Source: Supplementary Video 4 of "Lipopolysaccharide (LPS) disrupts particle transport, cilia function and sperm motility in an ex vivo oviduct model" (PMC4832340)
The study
The authors use pieces of cow oviduct, taken from slaughterhouse tracts in the diestrus stage and kept alive in buffer, to test what lipopolysaccharide (LPS, a bacterial endotoxin) does to particle transport, cilia beating, bound sperm and gene expression in the ampulla, the middle part of the oviduct.

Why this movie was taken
It is the LPS example of the particle transport test; Video 3 is the untreated control. A 5 mm piece of ampulla was opened lengthwise, pinned in a dish and kept for 2 h at 37 °C with 10 µg/ml LPS. Dynabeads (2.8 µm across) were then added as particles to be tracked. Single panel, grayscale, no fluorescent marker, no clock or scale bar. The methods give 12 frames per second for 10 s at 640 × 480 pixels; this file has 50 frames at 430 × 320, so its exact frame interval and scale are unsure. The paper does not label the structures seen in this view.

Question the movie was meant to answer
How do the particles move over LPS-exposed ampulla, in which direction and how fast?

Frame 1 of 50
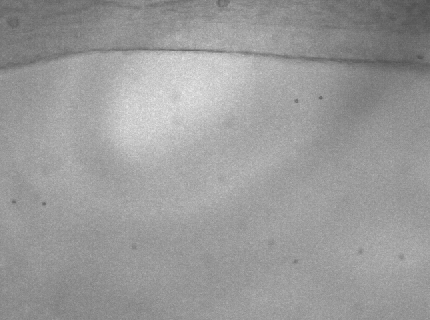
The living part of this system is the mucosa lining the cow ampulla, a folded epithelium of ciliated and secretory cells. In the oviduct, ciliated cells generally beat in coordination with a stroke biased toward the uterus, and secretory cells supply much of the fluid they push; together with muscle contraction, this helps carry the egg or embryo. The beads have no motility of their own, so directed travel would report the flow the cilia produce, though bulk drift in the dish could also carry them.

LPS is known from other work to act through TLR4 and trigger inflammatory signalling in oviduct epithelial cells. After 2 h of exposure, the test is whether this diestrus tissue still drives transport, and how fast and in which direction.

The opened ampulla presents a long, smooth boundary, probably the margin of a mucosal fold, although the tissue on either side is not labelled. The small dark dots scattered beside it are probably Dynabeads; some are crisp and others blurred, so they sit at different depths and may meet different flow speeds. Neither cilia nor single cells are resolved, and one still cannot tell drifting beads from stuck ones, so ciliary activity remains unknown here.

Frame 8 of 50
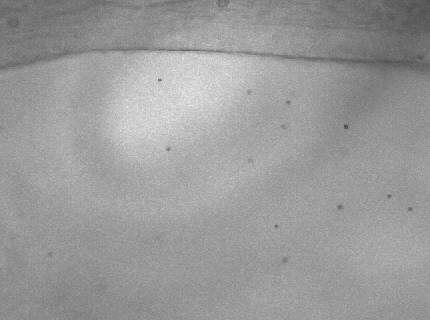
The LPS-exposed ampulla is carrying particles in one shared direction, which settles the earlier doubt about stuck versus drifting beads. Beads across the open fluid all travel the same way along the margin, most covering 3.5 to 5% of the field width per frame, and those entering farthest from it about 6%.

Ciliary beating is the likely driver, because the tissue shows its own activity. A strip only a few micrometres deep, on the fluid-facing side of the margin, flickers from frame to frame at about twice the level of the tissue behind it or the fluid beyond. Single cilia are not resolved, but beating cilia sampled too slowly to follow would look like this. The margin itself and the marks behind it stay put, so neither stage movement nor visible muscle contraction explains the travel; bulk drift could still contribute.

Beads far from the margin approach it obliquely, while those close to it run nearly parallel, as if the flow bends along the tissue. Several sharpen as they advance and others blur, so the current probably also carries them up or down. Whether LPS has slowed transport needs the control, and whether this direction is toward the uterus is unmarked.

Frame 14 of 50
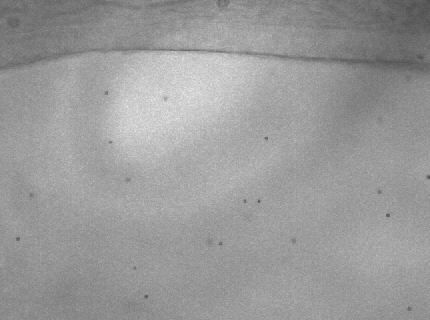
The LPS-exposed ampulla keeps up an unbroken stream. Every bead that can be followed travels the same way along the margin with no reversal, most at 3.5 to 5% of the field width per frame and those entering far from the margin at 5 to 6%, and new beads keep arriving from upstream. Neighbours stay together: two beads far from the margin advance side by side with their gap unchanged and come into focus together. That fits smooth viscous flow, in which many ciliary strokes would add up to one steady current.

The current is not uniform. Far from the margin, beads nearing the downstream side lose about a fifth of their pace, down to just over 3%. Beads running close to the downstream margin do the opposite and quicken, from about 4 to nearly 5%. A passive surface would hold back the fluid beside it, so this speed-up fits a push from cilia on that edge, where the flickering strip continues. A narrowing flow path could add to it, and bulk drift remains possible.

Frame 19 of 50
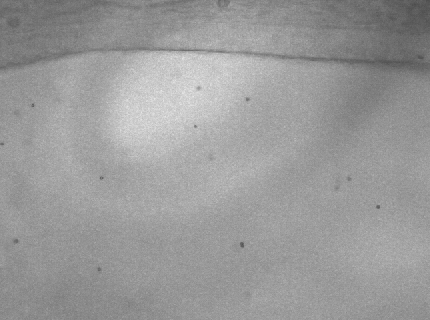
The LPS-exposed ampulla is still transporting every followable bead in one direction, without pauses or reversals, and the grading of the current becomes clear. Beads farthest from the margin on the upstream side cover 6 to 6.7% of the field width per frame while moving obliquely toward it. Those leaving at mid-distance slow to just over 3%, but a bead close to the downstream margin quickens to about 5%.

Slow fluid therefore lies between two faster lanes. The lane along the margin is what ciliated cells there would produce; beside ciliated nasal epithelium, bead speed is modelled with the ciliary tips as a moving wall (PMC5510807). The fast lane far from the margin probably belongs to another ciliated surface outside the view, upstream or below. Channel shape and bulk drift are not excluded.

The close pair also parts in depth: one bead blurs while the other stays sharp, yet their spacing barely changes, so speed differs little across that small depth. The margin does not shift, giving no sign of muscle contraction.

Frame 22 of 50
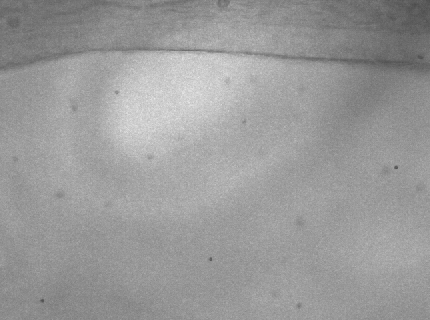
The LPS-exposed ampulla keeps the same one-way stream running, with no pause or reversal. Beads farthest from the margin still lead, at nearly 6% of the field width per frame, and downstream beads at mid-distance remain slowest, at about 3.5%. Several beads nearer the margin run faster than those, at 4 to 5%. This keeps the slow lane between two faster ones, as expected if cilia along the margin add a local push. A narrowing flow path or differences in depth could give part of the same pattern.

The current probably also has a vertical component. A dark, elongated particle, probably two beads stuck together, fades out of focus while a bead upstream sharpens as it advances. Beads this small should sink only a few micrometres per second, probably too slowly to explain focus changes within three frames, if the interval is near the stated rate.

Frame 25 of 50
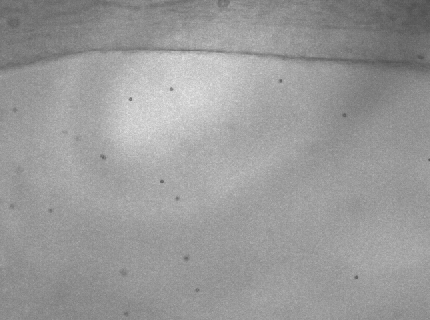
The LPS-exposed ampulla keeps its one-way stream, and one particle now shows how the tissue steers it. A blurred spot resolves into what looks like a two-bead clump. Over three frames its path swings from about 45 degrees to about 33 degrees relative to the margin, while its pace holds near 4.5% of the field width per frame. Single beads nearby move at about the same pace, as expected if the fluid passively carries everything this small. Fluid cannot cross the tissue, so it probably turns along it.

Speed keeps its earlier pattern: 6% or slightly more far from the margin upstream, just over 4% beside the margin, and about 3.5% at mid-distance downstream.

Several blurred beads sharpen while previously crisp ones fade, and one bead does both in turn. A stream rising or sinking together through the focal plane would do this. A focus shift could too, but the static marks keep their sharpness, which argues against it. The source of the push, cilia or bulk drift, remains unresolved.

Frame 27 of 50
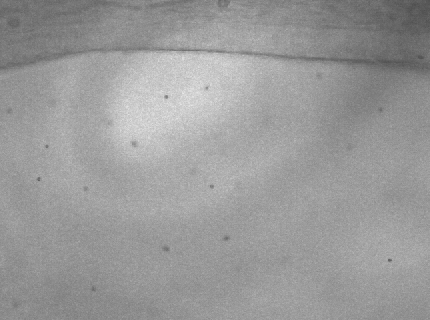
The LPS-exposed ampulla keeps its one-way current, which goes on bending beside the tissue. The two-bead clump flattens from about 33 to about 21 degrees to the margin and slows from 4.5% to about 4% of the field width per frame, as fluid deflected by a solid surface probably would.

Far from the margin, two beads cross the focal plane together, blurred, then sharp, then blurred, at 5 to 6% per frame. Others, including one beside the margin, stay sharp, so the vertical motion is not shared by the whole stream, as I had suggested. It may belong to a local sloping or swirling flow over folded epithelium.

Two neighbouring beads at mid-distance also separate slightly: one fades and slows to about 3.6% while the other, farther from the margin, sharpens and holds 4.2%. They probably ride adjacent fluid layers at different speeds. No bead pauses or sticks, so transport persists after LPS, but its driver remains unproven.

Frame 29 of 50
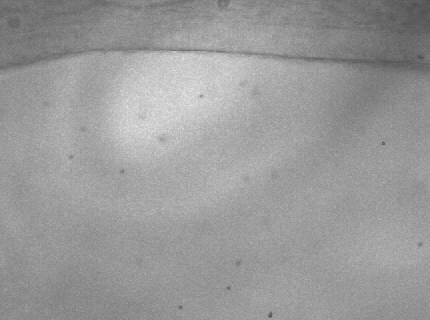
The LPS-exposed ampulla is still carrying every followable bead in one direction, and the two-bead clump enters a stretch of the current that slows whatever it carries. The clump turns almost parallel to the tissue, from about 13 to 5 degrees, slows to roughly 3.3% of the field width per frame and blurs. A blurred bead just upstream of it, slightly nearer the margin, does the same, easing from 4 to about 3.6% as its path flattens. A single bead that passed the clump's stretch a few frames earlier also slowed to about 3.4%, so neither clump size nor chance explains it.

This place is probably a slow lane of the flow, between the faster fluid along the margin and the faster fluid far from it. Because the clump and the earlier bead also faded there, a change in depth may contribute; focus alone cannot say whether they rise or sink.

At mid-distance downstream, a bead sharpens and holds 4%, so the 3.5% slow zone is not uniform. Fresh beads farthest from the margin still lead at about 6%, so supply from upstream has not waned.

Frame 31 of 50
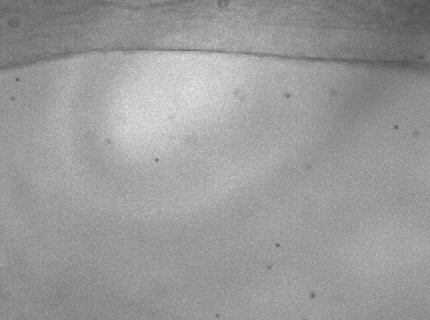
The LPS-exposed ampulla keeps its one-way current, and beads entering far from the margin now show it losing pace as it nears the tissue. Two single beads and a second probable clump advance together, slowing from about 5.2–5.7% to 4.9–5.3% of the field width per frame. Clump and singles keep similar speeds, so all are probably carried passively. They do not spread sideways as they slow, so if the flow is steady, the stream probably widens in depth.

The earlier clump now runs parallel to the margin at 3.1–3.3% and almost vanishes from focus. The blurred bead slightly nearer the margin keeps slowing too, to about 3.4%, so the slow lane acts on both. Farther downstream and closer to the margin, a bead sharpens and quickens from about 3.6 to 4%, as fluid leaving that lane for the faster strip would.

No bead reverses or sticks, and fresh ones keep arriving. Transport continues after endotoxin, with cilia the likely but unproven driver.

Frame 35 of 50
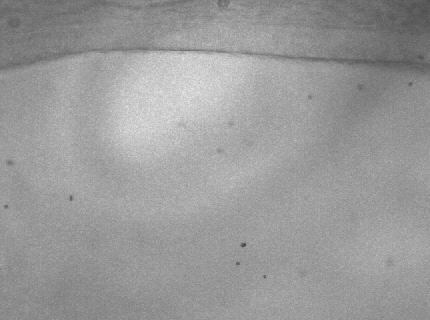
The LPS-exposed ampulla still carries every followable bead in the same direction, and one now skims the tissue itself. It slides along the fluid-facing edge of the upstream margin, within about two bead diameters of it, and still covers roughly 5.3 easing to 4.1% of the field width per frame. A passive wall would nearly stop fluid so close to it, so ciliated cells on this edge are probably propelling it, and the bead does not stick.

The current also speeds up again beside the downstream part of the margin. Two beads there quicken steadily, from about 3.8 to 4.4% and from 4.0 to nearly 4.9%. One blurs while the other sharpens, so a shared change in depth is unlikely to explain both; place along the tissue matters more. Cilia along that stretch may add a push, or fluid may be squeezed through a narrower path. A bead at mid-distance holds only about 3.6% as it blurs.

Far from the margin, a fresh probable clump and two single beads sharpen together, slowing from about 6 to just over 5%, while a bead just ahead fades at a similar pace. Supply from upstream therefore continues, and the fluid carries clumps and singles alike.

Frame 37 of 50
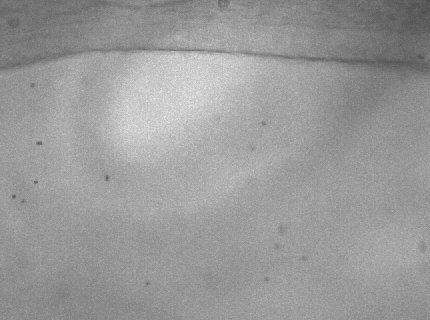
The LPS-exposed ampulla keeps its one-way stream, and the flow pattern itself looks steady. The clump and two single beads far from the margin advance in formation, easing to about 4.8 to 5% of the field width per frame, and all three blur. Another bead then emerges almost where one of them had been crisp. Upstream beads stay sharp or sharpen meanwhile, so a focus shift is unlikely; fluid probably slopes through the focal plane at that place. Their constant spacing suggests little shear across this patch.

Beside the downstream margin, one of the quickening beads goes on accelerating, to roughly 5% or slightly more, although it is now faint. Beads at mid-distance remain slower, at 3.6 to 4%. This strengthens the case for a lasting local speed-up, from a narrowed path or from cilia along that stretch.

Fresh beads enter upstream at about 4 to 4.5%, climbing obliquely toward the tissue. None stops or reverses, so transport persists without visible decline; its driver remains unproven.

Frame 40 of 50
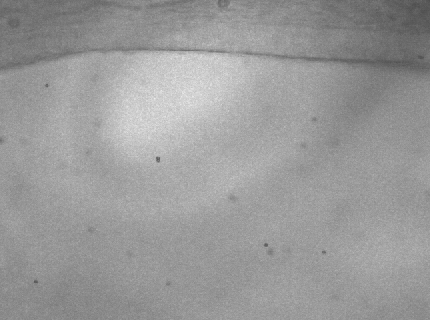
The LPS-exposed ampulla keeps its one-way stream, and successive particles now retrace one another's behaviour, which strengthens the case for a steady flow. Beside the upstream margin, a bead sharpens and then fades, and a second bead follows nearly the same track and sharpens in nearly the same place. Once sharp, each covers about 4.6 to 5% of the field width per frame. This is faster than the roughly 4% of beads at mid-distance downstream, so the margin is not simply a drag on the stream. Cilia there may add a push, although channel shape could do the same.

A vertical clump at mid-distance slows from about 4.5 to 4% while its path flattens from about 24 to 16 degrees, much as the earlier clump did. Just upstream, another clump and three singles fade together at 4.4 to 5%. The vertical clump stays crisp, so fluid there probably slopes through the focal plane.

Far from the margin, beads still lead at 5.5 to nearly 7%. Nothing sticks or reverses; the driver remains unproven.

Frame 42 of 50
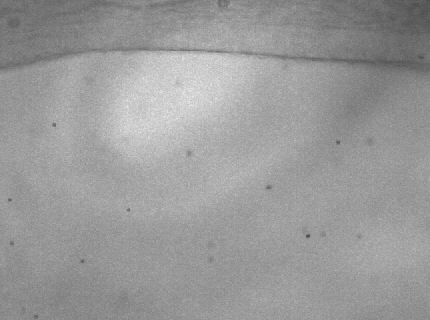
The LPS-exposed ampulla keeps its one-way stream, and the vertical clump now repeats the first clump's course. It turns from about 13 to 7 degrees to the margin, slows from about 4 to 3.5% of the field width per frame, and blurs. Two clumps bending and slowing alike, many frames apart, suggest a lasting flow pattern, probably shaped by the mucosa, rather than chance jostling.

At mid-distance, two close beads exchange focus: the leading-in-focus one fades while its neighbour sharpens. They keep their spacing and both slow from about 5 to 4.5%, so they ride the same local flow at slightly different depths. Others farther downstream sharpen or hold near 4% as beads around them fade, again arguing against a simple focus shift.

The bead beside the upstream margin blurs but still covers about 5%, so the fast strip there persists. A ciliary push or channel shape could maintain it. Fresh beads enter and none sticks or reverses, so transport shows no sign of failing, although its driver stays unproven.

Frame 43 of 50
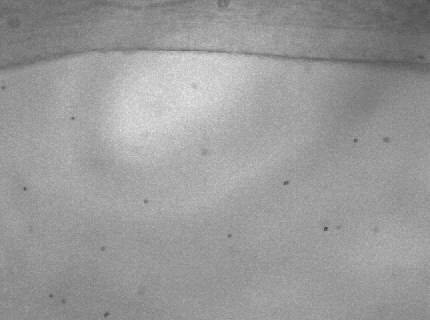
The LPS-exposed ampulla keeps its one-way stream, with fluid near the margin still outpacing the lane beyond it. A faint bead near the middle of the margin edges slightly away from the tissue at about 3.9% of the field width per frame, while the fading clump farther out still angles gently toward it at about 3.5%. If both tracks lie in the same fluid layer, the stream is narrowing there and should speed up beyond. Another faint bead right beside the downstream margin does cover about 5.2%, but only about 4.5% in the step before, so the quickening is uncertain. Squeezing by the mucosa's shape and a push from cilia along that edge would both fit, and one short interval cannot separate them.

Far from the margin on the upstream side, fluid leads as before: a bead and its blurred neighbour cover about 7%, and another farther along 5.6%. At mid-distance, the hidden member of the focus-swapping pair sharpens as its partner nearly vanishes, while neighbours stay crisp. A new bead by the upstream margin and a probable clump far from it enter, so transport persists; cilia remain its likely but unproven source.

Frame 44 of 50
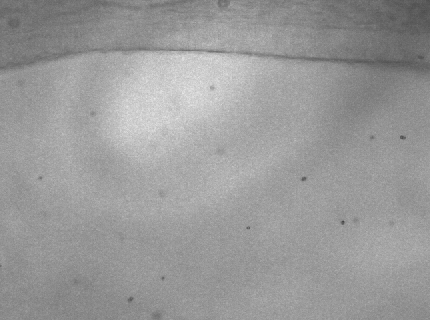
The LPS-exposed ampulla keeps its one-way stream, and fluid entering far from the margin remains the fastest: a newly arrived clump and a nearby single bead both cover about 6.6% of the field width per frame, the pace that earlier beads held there. The clump matches the single bead, which again fits passive carriage by the current. Supply from upstream shows no sign of weakening.

The bead near the middle of the margin now runs almost parallel to the tissue, at about 4.1%, so I made too much of its drift away. The fading clump farther out still angles inward at about 3.5%. Their tracks therefore still converge slightly, weakly supporting a narrowing stream. The bead beside the downstream margin is now barely visible and covers only about 4.2%, so its fast step of a moment ago was probably position error in a blurred bead.

Far downstream, one particle fades while a neighbouring probable clump sharpens at nearly the same pace, about 4%. They probably ride a shared flow at different depths. Whether cilia drive it remains unproven.

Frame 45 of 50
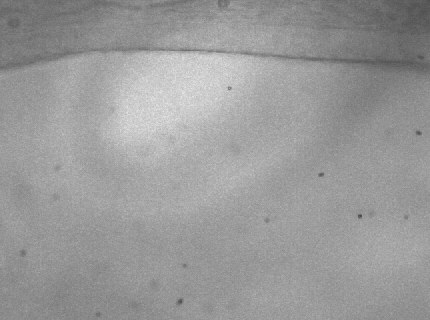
The LPS-exposed ampulla keeps its one-way stream, and its fastest region moves almost as a single block. The newly arrived clump far from the margin blurs abruptly while a neighbouring particle sharpens. Both cover about 6.3% of the field width per frame at the same angle, so the fluid shows little shear across whatever depth separates them. Particles at mid-distance stay crisp, which argues against a focus shift.

Closer in, the bead near the middle of the margin sharpens and runs parallel to the tissue at about 4.1%. The fading clump farther out still angles inward, at about 3.8% now and 3.4% a step earlier. That keeps the mid-distance lane slightly slower than the strip beside the tissue, as expected from a ciliary push along the margin or a narrowing flow path, although the clump's blurred position is uncertain.

A particle entering far upstream also covers about 6%, and none reverses or sticks. Transport persists; cilia remain its likely but unproven driver.

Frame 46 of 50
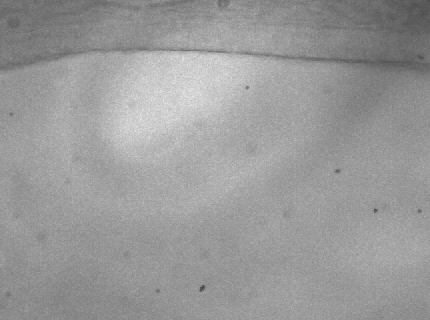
The LPS-exposed ampulla keeps its one-way stream, and the current carries even a larger aggregate at almost the same pace as single beads. The particle that was sharpening far from the margin now resolves into a cluster of probably three or more beads. It covers about 6% of the field width per frame, beside a single bead at roughly 6.3%, as expected if fluid sweeps both along passively.

Speed still falls toward mid-distance: a bead just ahead of the cluster fades at about 5.3%, and another farther downstream blurs at just under 5%. The cluster sharpens as these fade, while downstream beads stay crisp at 3.5 to 4%, so fluid there probably slopes through the focal plane.

The old fading clump covers about 3.9% this time, close to the bead beside the tissue at 4.1%. Over its last few steps it averaged about 3.6%, so the slower mid-distance lane stands, though its edge is soft. A new bead enters near the upstream margin, so supply continues, with cilia still an unproven driver.

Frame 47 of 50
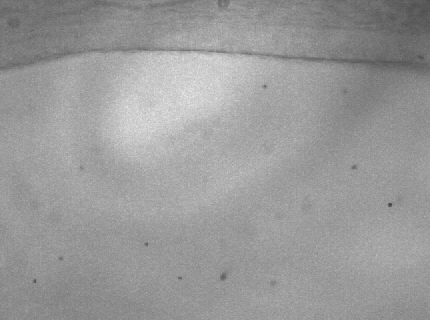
The LPS-exposed ampulla keeps its one-way stream, and fluid farthest upstream again supplies the fastest carriage. A particle there sharpens as it covers about 6.8% of the field width per frame, much as earlier particles did in the same place, so the flow in that region holds steady.

The larger cluster and the single bead behind it ease together, to about 5.6% and 6%. They keep nearly the same spacing, so the current is probably slowing along this path for both rather than dragging behind on the bigger particle. The cluster blurs within one frame while a bead closer to the tissue snaps into focus at about 5.1%. These opposite changes again fit particles crossing the focal plane at different heights, not a focus shift.

The bead near the middle of the margin still runs almost parallel to it at just over 4%, and mid-distance downstream beads move at 3.5 to 4%. The flow gradient therefore persists; cilia remain its likely but unproven source.

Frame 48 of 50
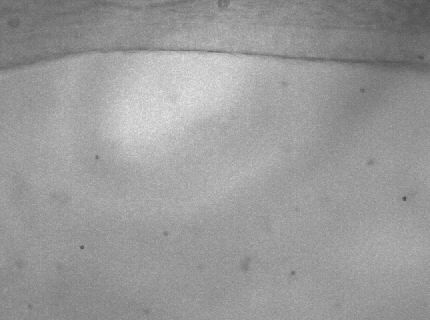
The LPS-exposed ampulla keeps its one-way stream, and the current again runs fastest far from the margin. A bead there fades while covering about 6.7% of the field width per frame, and the one beside it, closer to the tissue, sharpens at about 5.6%. The flow therefore probably changes noticeably over a short distance or depth.

The larger cluster, now very diffuse, covers roughly 5.3%, and the single bead behind it nearly vanishes at about 5.6%. Both have eased at every step, so the current they ride loses pace as it nears mid-distance, although blur makes these figures loose.

Next to the tissue, a bead near the middle of the margin blurs but quickens to about 4.5%, and another ahead sharpens at 4.1%. Mid-distance downstream beads hold 3.7 to 3.9%. This modestly supports the faster strip beside the tissue, from a ciliary push or channel shape. None reverses or sticks and fresh particles enter, so transport persists with its driver unproven.

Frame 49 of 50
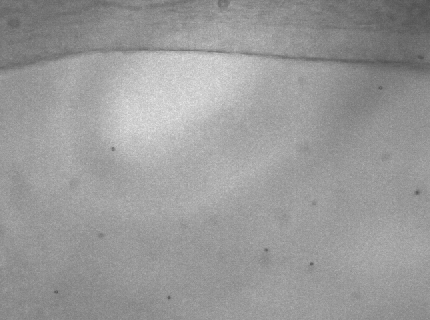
The LPS-exposed ampulla keeps its one-way stream, and fluid entering farthest from the margin still carries particles fastest. One bead there snaps into focus while covering about 7% of the field width per frame, and another sharpens at about 6.4%. Closer in, a bead that had been crisp blurs at about 5%, while downstream beads at mid-distance move at only 3.3 to 3.8%, so the gradient along the stream persists.

Where a diffuse aggregate had been, a crisp bead now stands beside a remaining blur. A fainter spot already sat on that side of the aggregate a frame earlier, and both advance by almost the same step. A part or close companion of the aggregate lying at a different height is therefore more likely than a sudden tumble; it is carried into the focal plane as the rest leaves it.

The blurred bead near the middle of the margin covers about 4.1%, within the 4 to 4.5% it has shown as it moves downstream. The sharper one ahead holds 4.2%, leaving the faster strip modest. Nothing sticks or reverses; cilia remain the likely but unproven driver.

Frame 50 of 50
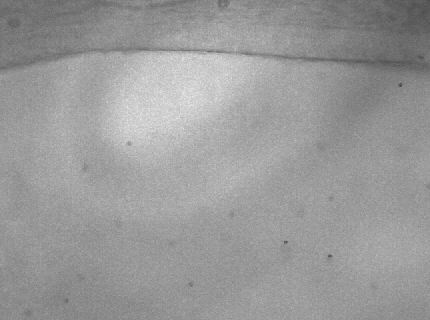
The LPS-exposed ampulla ends the movie with its one-way stream intact: no followable bead reverses, stalls or sticks. Fluid far from the margin still carries beads fastest, at about 6 to 6.6% of the field width per frame, against 3.7 to 4.2% at mid-distance downstream. The bead beside the downstream margin sharpens and quickens to about 4.7%, again supporting a modest faster strip there. Upstream, a blurred bead sharpens as it climbs steeply toward the tissue at 4.6%, while a neighbour that has already turned covers only 4%, so direction and pace still change over short distances.

Two crisp beads both trail a faint smudge on the same side. Oblique optics could create it, so some apparent clumps may be single beads, although the smudge beside one of them lies where the large aggregate was fading.

Coordinated ciliary beating remains the likely source after 2 h of endotoxin. The fluid-facing edge of the margin flickers as strongly as at the start, and beads beside it are not held back as they would be by a passive wall. The fast fluid far away probably has its own ciliated surface out of view. Bulk drift is not excluded, and without scale, timing, uterine orientation or matched controls this movie cannot show whether LPS slowed transport.

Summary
In the oviduct, ciliated cells generally beat together to push luminal fluid. Beads have no motility, so they report that flow. Throughout the movie, LPS-exposed ampulla carries every followable bead one way along the probable mucosal margin. The frame 1–8 comparison establishes this, and it still holds at frame 50 (roughly 4 s if the stated 12 frames per second applies). No followed bead reverses or sticks, fresh ones keep entering, and pace at a given place does not change over time. The margin does not shift, so visible muscle contraction is not the cause. Its fluid-facing edge does flicker, in a strip a few micrometres deep and from frame to frame throughout, as beating cilia would.

The flow is graded. Beads entering far from the margin move obliquely toward it at about 5–7% of field width per frame, then bend parallel. Two probable clumps repeat this turn, at frames 25–31 and 37–43. Mid-distance beads slow to about 3–4%, while beads beside the margin reach 4.5–5%, and one skims the tissue at 4–5% (frames 31–36). A passive wall would hold such beads back, so cilia on this edge are a likely driver, probably joined by a ciliated surface out of view. Single cilia are not resolved and bulk drift is not excluded.

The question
The movie answers this partly. Direction within the view is clear: beads travel from left to right, along the margin or obliquely toward it, throughout; the clump tracks in frames 25–31 and 37–43 show it well. Whether this is toward the uterus is unmarked.

Relative speed is also measurable: about 3–7% of field width per frame, typically 4.3%, fastest far from the margin upstream. Absolute speed is not, because scale and frame interval are unsure. Using bead size as a rough ruler, I guess a typical speed near 200 µm/s, perhaps off by twofold. Transport clearly persists after 2 h of LPS. The control example (Video 3) likewise shows one-way flow with a broadly similar typical step, but one clip of each, filmed at different places in a graded flow, cannot show whether LPS slowed it.

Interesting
First, speed dips at mid-distance and rises again toward the flickering margin, most clearly downstream (frames 8–16, 31–37). In the control, beads also run fastest beside two flickering fold edges and slowest between them, so the far fast lane here may border another fold outside the view. Beside ciliated nasal epithelium, bead speed is likewise modelled with ciliary tips as a moving wall (PMC5510807). I am fairly confident of the gradient, less of its cause, since mucosal shape may narrow the flow. Mapping flow in several planes alongside high-speed cilia imaging, with and without ciliary arrest, would separate cilia from shape and bulk drift.

Second, neighbouring beads change focus in opposite ways while static marks stay sharp (frames 45–48). Fluid probably slopes or swirls over folds, which might bring particles to the epithelium. I am moderately confident; three-dimensional tracking would test it.

Third, no followable bead is captured, even the one skimming the tissue, and probable clumps keep pace with singles (frames 31, 44). Beads may ride above the ciliary tips, or the surface may bind them poorly. I am confident they do not stick here, but not why, and some clumps may be optical. Near-surface imaging, with plain beads, coated beads and cumulus–oocyte complexes, would test this.

